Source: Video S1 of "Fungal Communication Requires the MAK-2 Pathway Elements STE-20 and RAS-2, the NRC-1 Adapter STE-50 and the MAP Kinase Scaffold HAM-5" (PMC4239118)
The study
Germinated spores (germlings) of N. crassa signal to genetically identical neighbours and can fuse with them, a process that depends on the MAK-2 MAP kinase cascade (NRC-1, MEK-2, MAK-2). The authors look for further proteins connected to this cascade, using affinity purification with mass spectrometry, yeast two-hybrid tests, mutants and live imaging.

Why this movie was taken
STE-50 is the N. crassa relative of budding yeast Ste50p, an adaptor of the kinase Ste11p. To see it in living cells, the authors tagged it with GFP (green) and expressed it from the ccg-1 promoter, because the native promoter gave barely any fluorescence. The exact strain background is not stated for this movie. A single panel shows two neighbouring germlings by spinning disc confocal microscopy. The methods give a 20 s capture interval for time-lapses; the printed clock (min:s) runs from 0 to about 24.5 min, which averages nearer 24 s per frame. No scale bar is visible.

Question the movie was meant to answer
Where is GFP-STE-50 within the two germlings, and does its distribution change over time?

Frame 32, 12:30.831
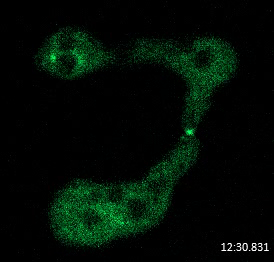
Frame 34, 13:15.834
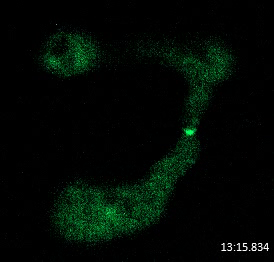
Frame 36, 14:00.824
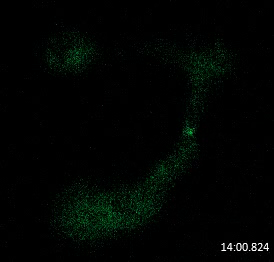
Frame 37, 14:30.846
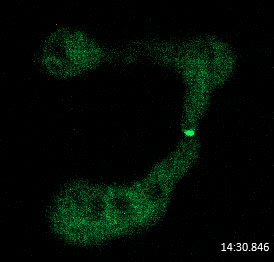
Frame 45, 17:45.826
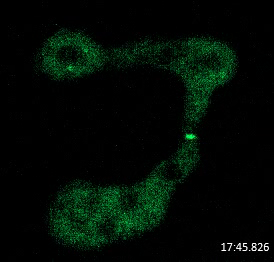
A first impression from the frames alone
The lasting contact bar waxes and wanes about every four minutes, as if the germlings' turns continued beneath it. Seen: the contact pool does not empty but is not steady. It is weak near 12:00, strong from 12:30 to 15:15 (apart from the 14:00 focus loss), reduced at 16:00 to 16:30, strong again around 17:45 to 19:15, reduced by about 20:00 to 21:00, jumps at 21:15, stays bright to 23:00 and is dimmer from 23:45 to 24:30. Before contact the onsets were lower 0:30, upper 5:00 and lower 9:00. Adding rises near 12:30, about 17:15 to 17:45 and 21:15 gives a series spaced roughly 3.5 to 5 min. Inference: if each germling keeps its cycle of about 8 min and the two alternate on membranes too close to resolve, their summed signal should ripple at about half that period without reaching zero. Contact would then raise a floor under the oscillation without stopping it. The curved upper bar near 13:15 and its later shift toward the lower cell agree with the predicted order upper, lower, upper. The later dips are shallow and focus or tilt affects some of them.

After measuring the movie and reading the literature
Fusing fungal cells may keep taking turns after touching
The bright band of signalling protein where two fungal cells meet rises and falls, but no rhythm can be proved in this film; in one cell pair of one sister film a partner protein shows the two cells still taking turns, for four more turns after the lasting band appears.

Germlings of Neurospora take turns: the MAK-2 module gathers at one tip, disperses, then gathers at the partner's. Does contact stop this? The first reader saw the GFP-STE-50 bar wax and wane about every four minutes and inferred hidden turn-taking.

First, what fails. In this single pair the bar's position does not alternate: it moves 5 pixels toward the lower cell between 14 and 18 min and never returns. The rhythm is not secure: about 4 min fits best, but p runs from 0.01 to 0.58 across about a dozen variants. Of the dips, only 20:30-21:00 with its jump at 21:15 (139 to 201) is clearly free of focus change; 14:00 is focus loss, 19:45 partly so, 16:30 slight. A RAS-2 bar varies by a similar fraction. So the fluctuation is real, the period only suggestive. The same test reaches only p 0.056 on the visible pre-contact alternation, so it cannot exclude a rhythm either.

Video S2, one HAM-5-GFP pair, offers a better marker, because puncta fill the body of whichever cell is active. Dominance switches every 4.4-5.3 min early on, then at 30.5, 35.0, 40.4 and 46.0 min once the lasting bar is present; left and right stay anticorrelated (-0.71, then -0.76). The contact signal no longer empties, yet still swings. That is seen. Against a simple account, the fourth turn overlaps, bar position follows the turn in 3 of 4 turns, bar brightness does not track phase significantly (p 0.27), and the predicted half-period ripple is absent. In S3 the MAK-2 bar fades, recovers and shifts, but body puncta there do not anticorrelate. Turn-taking after contact therefore rests on one pair; its extension to STE-50, the cause of the floor and the fusion state are untested.

The paper gives a 3-5 min period and accumulation at the contact point; its Figure 3A stills at 33:40 and 38:20 contain opposite phases without comment, and Figure 2 shows five stills only. The nearest known result is EOP-1, which continues to oscillate at the contact point; HAM-5 puncta also co-oscillate in phase after hyphal merger. What remains new is modest: antiphase HAM-5 turns in one touching germling pair, over a signal that no longer empties. Two older papers could not be opened. Two-colour pairs, imaged in z through mixing, would decide it.

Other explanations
1. Irregular fluctuation of one accumulated pool, no rhythm: about 40% for S1. For: about three cycles, p 0.01-0.58 by normalisation, no alternating centroid. Against: the steady-flank jump is large (139 to 201 in 15 s) and a partner protein still alternates in S2.
2. Focus or tilt of the thin neck: about 20% as main cause in S1. For: 13:45-14:00 focus loss, flank correlation 0.73, flanks dim at 19:45 and after 23:00. Against: 20:30-21:15 change with steady flanks; fit survives flank regression (p 0.01).
3. One-off handover or the upper tip pushing the interface down explains the 14-18 min centroid shift: about 60% for the shift. For: monotonic, no return, bar flattens.
4. Bleaching or saturation: bleaching fits only a slow decline; up to 14 pixels at or above 250 compress peaks and do not make dips.

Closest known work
Nearest: PMC13075794 (opened, passages): GFP-EOP-1 'continued to oscillate at the contact point' after physical contact in N. crassa germlings; the fused unit then oscillates in phase. Same: oscillation persists at the contact point. Differs: EOP-1 works with SO, not the MAK-2 module; a raised floor and post-contact antiphase are not described in passages read.
PMC4238974 (opened, passages): HAM-5-GFP stays at the germling contact site until cytoplasm mixes; in hyphae puncta co-oscillate in phase for 30 min after membrane merger (its Fig 7C). Same protein as S2, oscillation outlives contact. Differs: hyphae, in phase. Its Movie S1 legend mentions oscillatory recruitment 'to the CAT tips and puncta of germlings and to the site of contact', which may already show the same thing; movie not viewed.
PMC10522335 (opened, keyword passages): oscillation before fusion in Arthrobotrys; nothing on a contact bar found.
PMC12561907 (opened, passages): CSR-3 and MAK-1 at the contact zone; no oscillation there found.
PMC2780775 and PMC5992590 were not available, so earlier description is not excluded.
Left as new: antiphase turns of MAK-2-module puncta continuing in one touching germling pair over a contact signal that no longer empties.

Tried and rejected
S1 normalised to whole-cell cytoplasm: weakens the 4 min fit and is inflated by focus loss. Global focus index: no link to mid-movie dips. S1 centroid as turn marker: monotonic, came out against the claim. S1 upper/lower cytoplasm ratio: drifts, no usable rhythm. S3 left/right body puncta: no anticorrelation. S2 bar brightness against phase: not significant (p 0.27). S2 bar at half period: absent. S2 bar correlates -0.64 with left and 0.42 with right diffuse cytoplasm, expected if protein leaves the cytoplasm in the active cell, but not separated from focus. S7 RAS-2 as negative control: best 8 min, p 0.11, CV 0.16 similar to S1's 0.14, and saturated, so it does not show that S1's variation is special. S3's last fall (24:00-24:40) was dropped as support because left puncta dim with it.

